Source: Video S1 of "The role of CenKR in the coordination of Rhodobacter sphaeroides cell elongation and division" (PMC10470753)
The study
The authors examine how the CenKR two-component system affects growth and division of the rod-shaped alphaproteobacterium R. sphaeroides, comparing wild-type cells with cells overexpressing the histidine kinase gene cenK.

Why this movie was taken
It is the wild-type reference for where cell wall is made. Growing cells were incubated for 1 h with RADA, a fluorescent D-amino acid that cell wall enzymes incorporate into peptidoglycan (PG). Free dye was washed away and the cells were left to grow under an agarose pad of growth medium without dye (chase). Grey-scale brightness is RADA fluorescence: PG labelled in the pulse carries dye, whereas PG made from native precursors during the chase does not. Single panel, fluorescence channel only, widefield microscope, 100x objective. One frame every 45 min, 11 frames; the printed clock runs from 00h00m to 07h30m. Scale bar 5 µm.

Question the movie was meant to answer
How does the RADA label change in amount and position within cells and their descendants during the chase, and what does this suggest about where new PG is added?

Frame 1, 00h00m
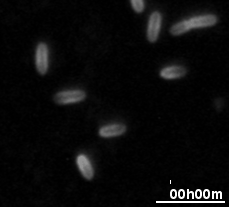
Each rod is enclosed by a single peptidoglycan (PG) sacculus, a mesh of glycan strands crosslinked by short peptides that lies in the periplasm and holds the cell's shape against turgor. To grow, the cell must cut this mesh and insert new strands without rupturing it, then build a septum that becomes two new poles. Rods differ in where they insert: *E. coli* elongates along much of its sidewall, whereas many alphaproteobacteria use a restricted zone. For *R. sphaeroides* the evidence was mixed: MreB sits near midcell for most of the cycle [PMC10470522], but one D-amino acid study saw sidewall labelling in elongating cells [PMC6381277].

Transpeptidases exchanged RADA into the PG during the pulse, so the dye now marks old wall. Dispersed insertion during the chase should dim the whole cell evenly; zonal insertion should open a dark gap between bright, retained regions.

At the start, the wall is labelled along essentially the whole cell. Most rods, about 2 µm long, have brighter edges than centres, as expected for a labelled envelope seen side-on. The pulse was not even, though: the short horizontal rod and both lower rods are roughly twice as bright at one end. Synthesis in newborn cells has been reported to start at the new pole [PMC10470522], so the bright end may be the younger one, although tilt could also dim an end. The longest, bent cell narrows partway along, so it is probably a dividing pair. No dark zone is evident yet.

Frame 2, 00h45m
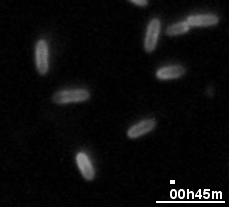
The cells have begun to grow on unlabelled precursors: the single rods are about 8–16% longer, while their RADA brightness per length is equal or slightly lower. No dark band has opened, but this does not yet rule out zonal growth. A cell that gained 0.15–0.3 µm would have a strip of new wall near the resolution limit of light, easily blurred by labelled PG on either side. Nor can small dilution be read here: the label summed over each rod rose slightly in most cells, which insertion of native PG cannot cause, so focus, illumination or leftover dye could hide a small loss.

The bent pair shows division nearing or reaching completion, supporting the earlier reading. Its halves are now offset at a sharp junction, as if the shared septal wall has been split, probably by PG hydrolases, and the daughters are sliding past each other. The abutting ends remain labelled, so much of the wall forming these new poles was probably built during the pulse. The daughters differ in length, though tilt may shorten the dimmer one.

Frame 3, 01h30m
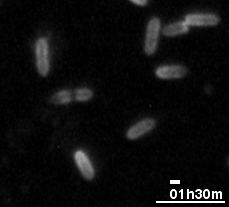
One cell has now built unlabelled wall at midcell, the first localized sign of new PG. The rod left of centre, evenly labelled across its middle 45 min ago, has grown from about 2.7 to 3.1 µm, and a narrow dark gap divides its RADA signal into two nearly equal halves. Both halves keep their label right up to the gap, so old wall was probably pushed apart by insertion between them rather than diluted throughout.

This cell may be dividing as well as elongating: a divisome building the septum from native precursors would also leave the middle dark, and constriction would reduce the signal there. Fluorescence alone cannot show whether the daughters are still joined. The contrast with the bent pair, whose abutting ends remain labelled, fits septal synthesis there largely during the pulse.

Most other rods lengthened by only 5–10% without a clear gap, so zonal elongation before division is still unproven. The cells evidently differ in growth rate or cell-cycle stage.

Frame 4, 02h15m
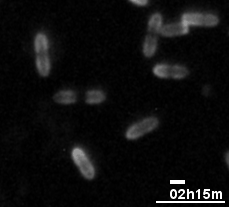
Midcell insertion of unlabelled PG now looks like the general pattern, reached at different times in different cells. The rod beside the bent pair grew from about 2.8 to 3.2 µm and opened a dark gap between two labelled halves. The upper-left rod and the short horizontal rod show fainter bands near midcell, and the longer daughter of the bent pair has a weak dim zone. The halves keep most of their label, so little new wall was apparently mixed into the old.

In the cell that opened first, the gap widened from roughly 0.3 to 0.7 µm while the labelled segments barely lengthened. Their facing ends look blunt, with bright sides but no bright cap, so the new poles are probably unlabelled PG; some of the gap could be empty space if the daughters have separated.

The horizontal rod's band shows little narrowing, which favours zonal elongation before constriction, though an early septum could look similar. The two lower rods also lengthened, by about 0.3 µm (roughly 15%), but show only a shallow dip, 10–15% below their dimmer half. Their zones are probably just opening, near the limit of resolution.

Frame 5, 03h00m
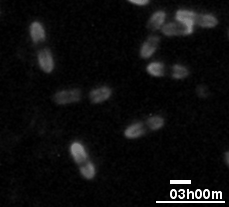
Zonal insertion at midcell now accounts for most of the visible growth. In the short horizontal rod, the faint band has become a gap of about 0.6 µm, while the cell gained roughly 0.4 µm and its labelled halves kept their lengths. Each half is a bright U open toward the gap, so old PG persists in the outer pole and sidewalls, and the inner poles are probably new wall.

The upper-left rod opened a similar gap. Both lower rods, which had only a shallow dip at 02h15m, now have dark bands that split the label somewhat unequally, suggesting slightly off-centre synthesis. The longer daughter of the bent pair also has a clearer band.

The halves of the rod beside that pair have tilted out of line, so they have probably separated or are hinged at a narrow septum. In the first cell to open, the left labelled segment lengthened from about 1.7 to 2.1 µm and dimmed by about a third, with a dip of about a fifth near its middle. This may be a second zone starting, although insertion into old wall, tilt or blur could contribute; its sister kept its label.

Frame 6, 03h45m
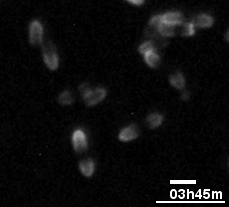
At least one daughter has entered a second round of midcell insertion. In the first cell to open, the left daughter's single 2 µm labelled segment has apparently been replaced by an outer piece about 1 µm long and a faint inner one, the latter now against its sister. Coming about 2.25 h after this family's first gap, the split fits one cell cycle, since wild-type doubling is about 2.5 h in culture [PMC9275681]. Each round would halve the old wall a cell inherits while retaining it at the poles.

In the lower rods, gaps of about 0.5 µm (left) and 0.75 µm (right) now separate the labelled halves. The bright half of the lower left rod grades from an intense old pole to a dim inner end. Some old and new wall may mix at the zone's edge, but this rod was already brighter toward that pole after the pulse, so part of the gradient is inherited.

The horizontal rod's halves have apparently swung apart, and the upper-left halves overlap sideways, implying completed separation. In the crowded cluster, the bright label by the bent pair's junction persists beside a widening gap, fitting a stable pole, though overlap makes lineages uncertain.

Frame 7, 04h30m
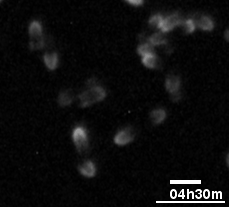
The second round of zonal growth has now reached the upper-left family. Its upper daughter, which carried one continuous segment at 03h45m, is split by a dim band into a bright outer cap and a much fainter inner piece. Its sister keeps a bright U at the outer pole, while its dim inner side has faded or been displaced. Inner ends built mostly during the chase carry little dye, so each new zone should leave one dye-rich and one dye-poor offspring.

In the family left of centre, the right daughter lengthened from about 1.65 to 1.95 µm as its middle dimmed to about half the brightness of its ends, consistent with the same process. The faint piece beside it has shifted away from the outer piece, suggesting separation.

The lower right halves moved from about 2.2 to 3.1 µm apart, centre to centre. Each stays brightest at its outer pole, so that wall looks inert, but fluorescence cannot show how much of the gap is unlabelled wall rather than empty space.

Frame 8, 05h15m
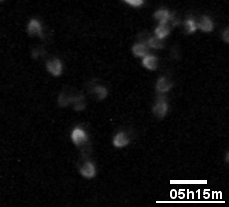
The second round of zonal growth is now well advanced in several lineages. In the family left of centre, the right daughter's dimming middle has become a dark gap, leaving a brighter cap at its outer pole and a dimmer inner piece about 1.9 µm away, now beside its sister's outer piece. This confirms the zone I suspected at 04h30m.

In the upper-left family, the outer cap and faint inner piece have moved from about 1.1 to 1.9 µm apart, and the cap stays compact. The lower left pair's bright half has likewise resolved into a short bright cap with very faint material toward its sister. The outer wall therefore seems largely inert, while unlabelled PG accumulates on its inner side.

This leaves successive descendants with unequal shares of dye: old-pole heirs stay visible, and others nearly vanish. Bleaching and focus also lower the signal, but neither readily explains this repeated asymmetry. The lower right halves are farther apart again, though one now lies against a neighbour, so movement after separation probably contributes.

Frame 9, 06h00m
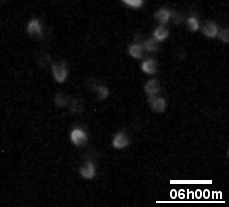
The second generation keeps adding unlabelled PG on the inner side of old poles, and the labelled caps hardly change. In the upper-left family, the lower daughter's outer pole moved about 0.5 µm outward and its labelled segment stretched from roughly 1.4 to 1.7 µm, brightest at the old pole and fading inward. This graded edge suggests that a new zone is drawing out mixed old and new wall, though less tilt could also lengthen it. Its sister's outer cap stays put and compact, while the faint inner piece has dimmed by about a third and lies about 0.6 µm farther away.

The lower cell of the lower left pair now reads as a U open toward its sister, a sign of the same process. In the cluster, the bright cap near the bent pair's junction stands clear as a C-shaped pole, and a neighbouring one resolves as a U as the cells spread. The two dim cells below shifted sideways and closer together, so cell-to-cell distances there reflect movement as well as growth.

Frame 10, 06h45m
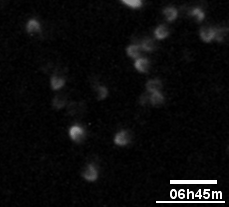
The lower daughter of the upper-left family has probably completed the zone I suspected at 06h00m. Its labelled segment, about 1.6 µm long and fading inward, is now a compact cap of about 1 µm at the old pole, with only a trace of label on its inner side. The cap also moved about 0.5 µm farther outward, which fits insertion of unlabelled PG behind it. The trace does not obviously account for all the dye lost from the segment, so tilt or focus may have helped shorten it.

The lower left lineage behaves similarly: its bright cap now reads as a C open toward its sister, and the two labelled ends moved from about 2.5 to 3.1 µm apart, although separated cells could also be pushed apart. Old wall is thus increasingly confined to hemispherical poles, which probably lack active elongation machinery.

Among the dye-poor cells left of centre, the left daughter's inner piece has almost vanished, while its outer piece is only slightly dimmer. Peak brightness in the best-kept caps did not fall, so bleaching alone is a poor explanation; dilution by new wall is likelier. In the crowded cluster, caps rearranged, and the two dim cells below now overlap, so spacing there mostly reports cells pushing past one another.

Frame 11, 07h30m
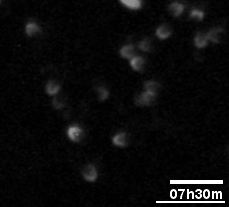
The old poles still keep their pulse-labelled PG after 7.5 h, and little about them changed in this interval. The isolated caps remain about 1 µm across, with brightness changing by less than about 10% in either direction. The lower left lineage's two labelled ends stay about 3.1 µm apart, so no new separation shows there. In the upper-left family, the lower daughter's cap moved about another 0.5 µm outward and now abuts a dye-poor neighbour, as continued growth behind it or pushing would cause. The cluster's caps shifted, and the two dim ones that already overlapped stay stacked, their summed label nearly unchanged, so their brighter centre reflects overlap and not new dye.

Across the movie, label began along most of the envelope, split at midcell and was then partitioned among descendants, leaving bright poles and faint or nearly invisible dye-poor cells. This supports repeated midcell PG insertion with very slow turnover at old poles. How much of that new wall came from elongation and how much from septation cannot be separated here, because unlabelled wall and constriction are both invisible.

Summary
*R. sphaeroides* grows by cutting its load-bearing PG sacculus and inserting new strands; at division it builds a septum that becomes two new poles. At 00h00m, RADA marked wall along essentially the whole of every rod, though several were brighter at one end. The bent pair, already narrowed, became offset at a sharp junction by 00h45m, with its abutting ends still labelled. From 01h30m to 03h00m other cells opened dark midcell gaps at different times, as wall from native precursors pushed two labelled halves apart. The earliest daughters showed a second round by about 03h45m, roughly one doubling time after their first gap, and it spread to other lineages by 05h15m. Labelled halves then split into a brighter outer cap and a dim inner piece, so dye passed unequally to descendants. By 07h30m most remaining label sat in caps about 1 µm across at old poles, while dye-poor relatives were faint or nearly invisible. Preservation was not universal: the outer pole of the left daughter left of centre, already dim at the start, lost nearly half its label after 03h00m.

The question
Label per cell falls over successive divisions, while its position changes from nearly the whole envelope (00h00m) to two halves flanking a dark midcell (02h15m), then to caps at old poles (06h00m, 07h30m). This suggests that most new PG enters near midcell, in repeated rounds, and that old polar wall is largely inert. Cells overexpressing *cenK*, chased the same way (Video S2), instead dim along long stretches with patchy remnants, so neat caps are not an automatic result of a chase. The movie answers clearly where label is kept and lost. It answers the insertion site only partly: unlabelled wall is invisible, some gaps are empty space between separated cells, and elongation cannot be distinguished from septation. Graded edges allow some mixing or dispersed insertion, though part of the gradient was already there after the pulse. Bleaching looks minor late on, because the brightest caps kept their peak brightness from 05h15m to 07h30m.

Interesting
1. A 1 h pulse labelled the whole envelope, although growth looks zonal. Transpeptidases may swap RADA into existing PG without inserting strands, as single D-amino acid probes largely do in mycobacteria [PMC6191288]. Some sidewall synthesis is the alternative, as proposed from labelling in this species [PMC6381277]. Moderately confident. Test with seconds-to-minutes pulses, a dipeptide probe that enters through precursor synthesis, or L,D-transpeptidase mutants.

2. The two poles of a rod can differ about twofold after the pulse, and the bias is inherited: the brighter ends of both lower rods became the brightest caps of their families. In newborn *R. sphaeroides*, labelling has been reported to start at the new pole before moving to midcell [PMC10470522], so these may be poles built just before or during the pulse. Moderate to low confidence, since tilt also alters brightness. Test by tracking pole age in phase contrast before the pulse.

3. The cell at the upper edge stayed bright with no visible split while its neighbours dimmed. If it was not growing, dye loss depends on growth and bleaching is minor, as the steady caps also suggest. Low confidence for this cell, because only one end is in view and more of it enters late. Test with growth-arrested cells under the same illumination.

